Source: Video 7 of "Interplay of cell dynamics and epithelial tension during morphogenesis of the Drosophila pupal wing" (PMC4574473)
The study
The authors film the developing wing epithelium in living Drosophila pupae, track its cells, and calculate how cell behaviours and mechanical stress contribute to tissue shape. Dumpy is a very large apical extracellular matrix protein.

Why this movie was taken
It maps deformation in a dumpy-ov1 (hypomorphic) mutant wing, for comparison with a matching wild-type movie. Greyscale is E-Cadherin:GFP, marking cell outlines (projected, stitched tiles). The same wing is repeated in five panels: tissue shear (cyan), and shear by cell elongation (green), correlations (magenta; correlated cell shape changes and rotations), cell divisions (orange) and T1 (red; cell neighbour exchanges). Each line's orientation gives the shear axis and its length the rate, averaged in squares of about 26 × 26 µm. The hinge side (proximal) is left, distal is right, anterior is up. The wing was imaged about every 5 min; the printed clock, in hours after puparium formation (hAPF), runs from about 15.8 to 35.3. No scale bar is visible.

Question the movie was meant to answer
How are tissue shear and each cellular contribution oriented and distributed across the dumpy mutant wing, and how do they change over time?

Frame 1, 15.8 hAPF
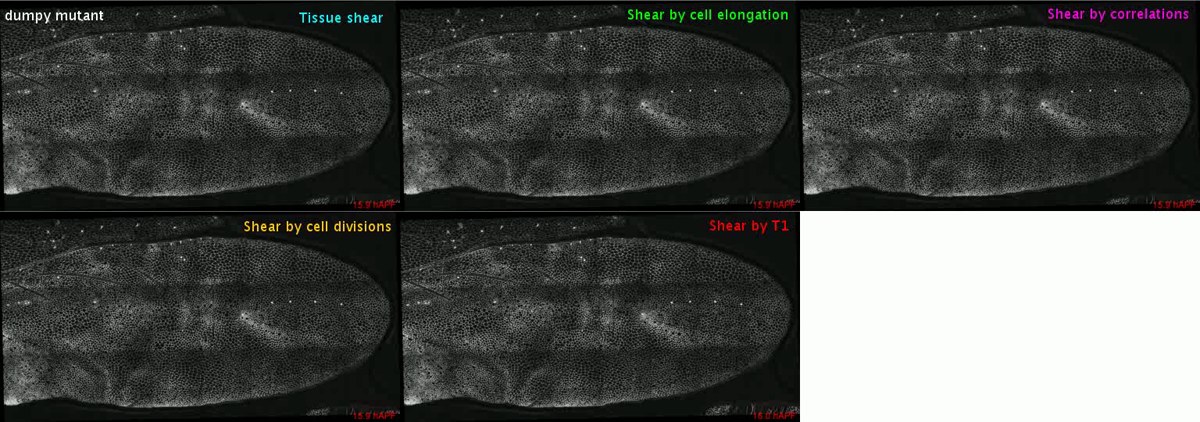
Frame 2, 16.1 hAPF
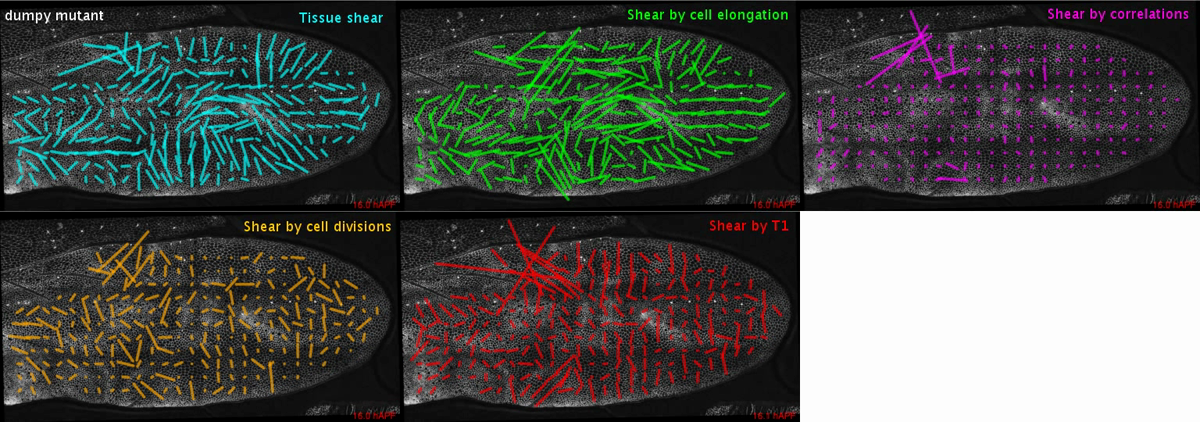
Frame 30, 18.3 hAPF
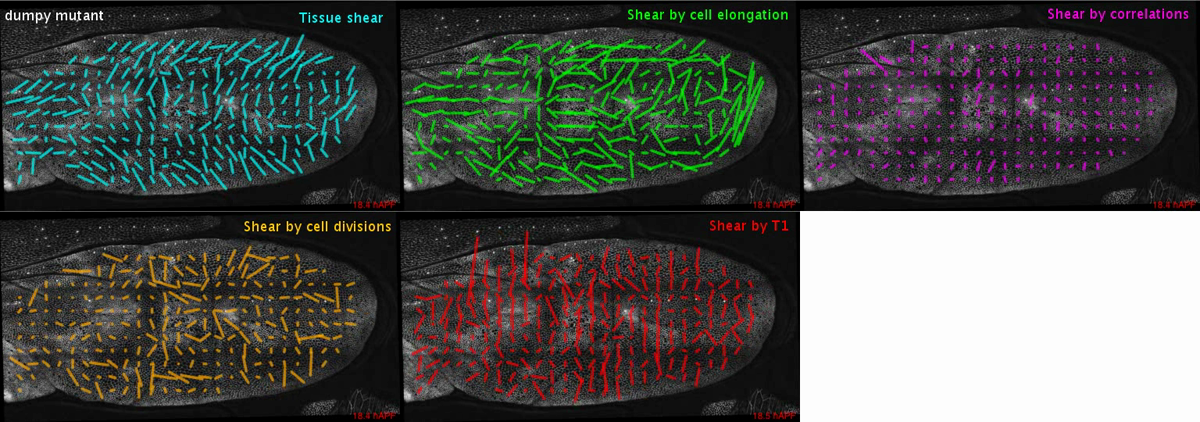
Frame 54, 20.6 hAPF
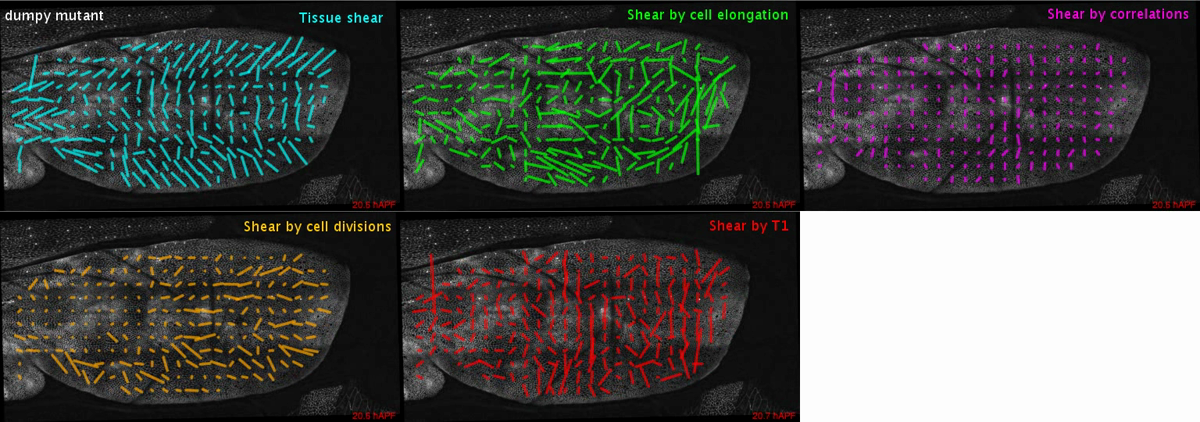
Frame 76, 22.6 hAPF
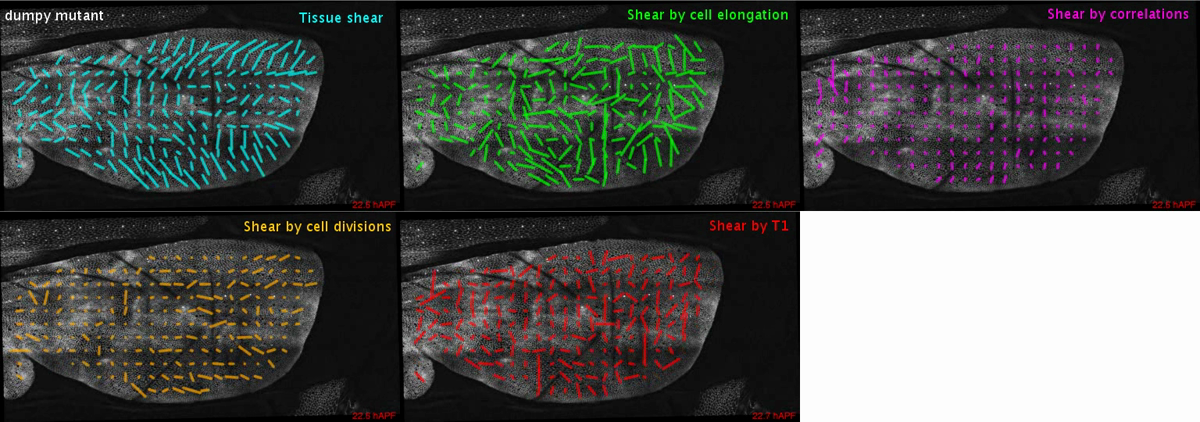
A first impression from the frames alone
A transient hold of the anterior-distal margin creates the oblique edge, then is lost. Seen: from about 18.5 to 20 hAPF the anterior-distal margin nearly stands still while the rest of the distal edge draws back. The rounded tip becomes a slanted edge with a corner, and afterwards corner and edge move hingeward at similar speed. Known: dumpy 'oblique' alleles are named for obliquely truncated adult wings. Inference: the oblique shape may be set in a short window by regionally uneven anchorage that fails in sequence (posterior and centre first, anterior last), rather than by uniform weakness. Uneven hinge pull is the main alternative. One wing only.

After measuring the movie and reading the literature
Wing corner outline pauses; tissue inside keeps moving
In one dumpy mutant fly wing the outline of the front outer corner pauses for under an hour while the rest of the tip retreats, but tissue about 13 µm inside it keeps moving, so the pause is not that whole patch of tissue being held; what the outermost cells do was not measured.

First, the limits. The outermost margin cells were not tracked, there is no depth information and no second dumpy movie. One of my own tracks, Video 11 rows 140-165, followed a drawn rectangle rather than tissue and is withdrawn.

As a fly wing develops in the pupa, its hinge contracts and pulls the blade inward. Dumpy matrix normally ties the wing edge to the cuticle. In dumpy-ov1 the blade pulls away and ends up obliquely truncated. The first reader saw the anterior-distal corner stand still around 18.5-20 hAPF and proposed that anchorage fails in sequence, anterior last.

The outline does pause, more briefly than described. At 19.1-19.8 h its speed is zero in three of five anterior-distal rows, with a clear catch-up in two, while central rows keep retreating. The slanted edge forms over this interval. The wild-type distal edge shows no comparable retreat.

Tissue just inside does not pause. Patches centred about 13 µm from the corner outline move hingeward at 12-13 px/h, near the central speed, in all four windows from 17.5 to 20.5 h (109 of 117 patches usable). A second rendering of the same wing gives about 28 against 33 px/h. A whole patch of tissue is therefore not held; a thin rim might be.

The strip between tissue and outline widens at the corner, from 21 to 43 px in Video 2 and from 13 to 29 px in uncontaminated rows of Video 11, where the central gap barely changes. However, gaps also widened earlier at the centre and posterior-distal edge, and outline and tissue speeds disagree by 2-4 px/h elsewhere. Cells entering view from the curved edge, a stretched tethered rim, and edge blur all remain possible.

Uneven anchorage itself is published. The source paper cut margin attachments in dumpy-ov1 at 22 hAPF and found recoil anteriorly and posteriorly but almost none distally. This supports the reader's view that weakness is not uniform. It speaks against the anterior hold being lost, since anterior attachments still bore tension in the wings cut, though those are different wings. Sequential failure is untested here. Uneven hinge pull may contribute, because anterior tissue is slower throughout.

What is left as new is small: a brief pause of the corner outline, out of step with tissue inside it, in one wing. Its likely cause is already in the source paper. Depth-resolved imaging of the corner at 18-20 hAPF in several wings would tell a held rim from edge cells rolling into view.

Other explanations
1. First reader's version: anchorage fails in sequence, anterior last, and the hold is then lost. FOR: outline pause and catch-up; gaps widen earlier at the centre and posterior-distal edge than at the corner. AGAINST: tissue 13 µm inside does not pause; anterior and posterior attachments still bear tension at 22 hAPF. The movie does not show attachments. About 10-15% as written.
2. The outermost rim alone is held and the strip behind it stretches. FOR: outline slower than tissue, gap growth (a check rows 165-190). AGAINST: cells near the edge do not look strongly elongated by eye, not measured. About 35%; not excluded.
3. Uneven hinge pull. FOR: anterior tissue is slower than central throughout. AGAINST: cutting the margin connections changes wing shape (call 17G), so the boundary matters. About 15% as main cause.
4. Segmentation, blur or compression. FOR: dim corner, compressed Video 2 frames 13-17, opposite-sign mismatches of 2-4 px/h elsewhere. AGAINST: the gap grows in the two clean trackings of separately encoded movies. About 20% for the gap, 10% for the outline pause.

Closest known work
PMC4574473 (source, opened in passages and figures) is nearest: same wing, and uneven margin attachment shown by cutting. Left as new: only the brief corner-outline pause and its mismatch with tissue motion, in one wing.
PMC8520396 (opened in passages): oblique wings are short and distally clipped with an L3-L4 indentation, from abnormal tension; no live timing in the passages read.
PMC7617321 (opened in passages): dpy-RNAi lowers proximodistal tension at 20 hAPF; no margin motion in the passages read.
PMC2930355 (abstract only): dumpy alleles.
Ray et al. 2015 on patterned anchorage is recalled, not found by search and not opened.

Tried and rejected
- Video 11 corner rows 140-165: the track follows the rectangle overlay, withdrawn. Rectangle detection there also failed (returned 0), and late gaps in all rows are affected.
- The statement that rows of new cells fill the gap rested partly on those tracks and is downgraded to a possibility.
- Image-correlation timing of Video 11 failed; timing is from tip position only.
- First Video 11 mask included the rectangle; first seed set was empty.
- Video 2 tracking timed out before the WT half: no WT tissue track.
- A posterior slowdown near 19 h did not recur; probably compression.
- Posterior outline rows with segmentation dropouts not used.
- Videos 8 and 9 (WT cuts, shown from 21.5 and 20.0 hAPF) start too late for the window; they end narrowed and rounded without the dumpy slant.
- Video 6 opened, not analysed.

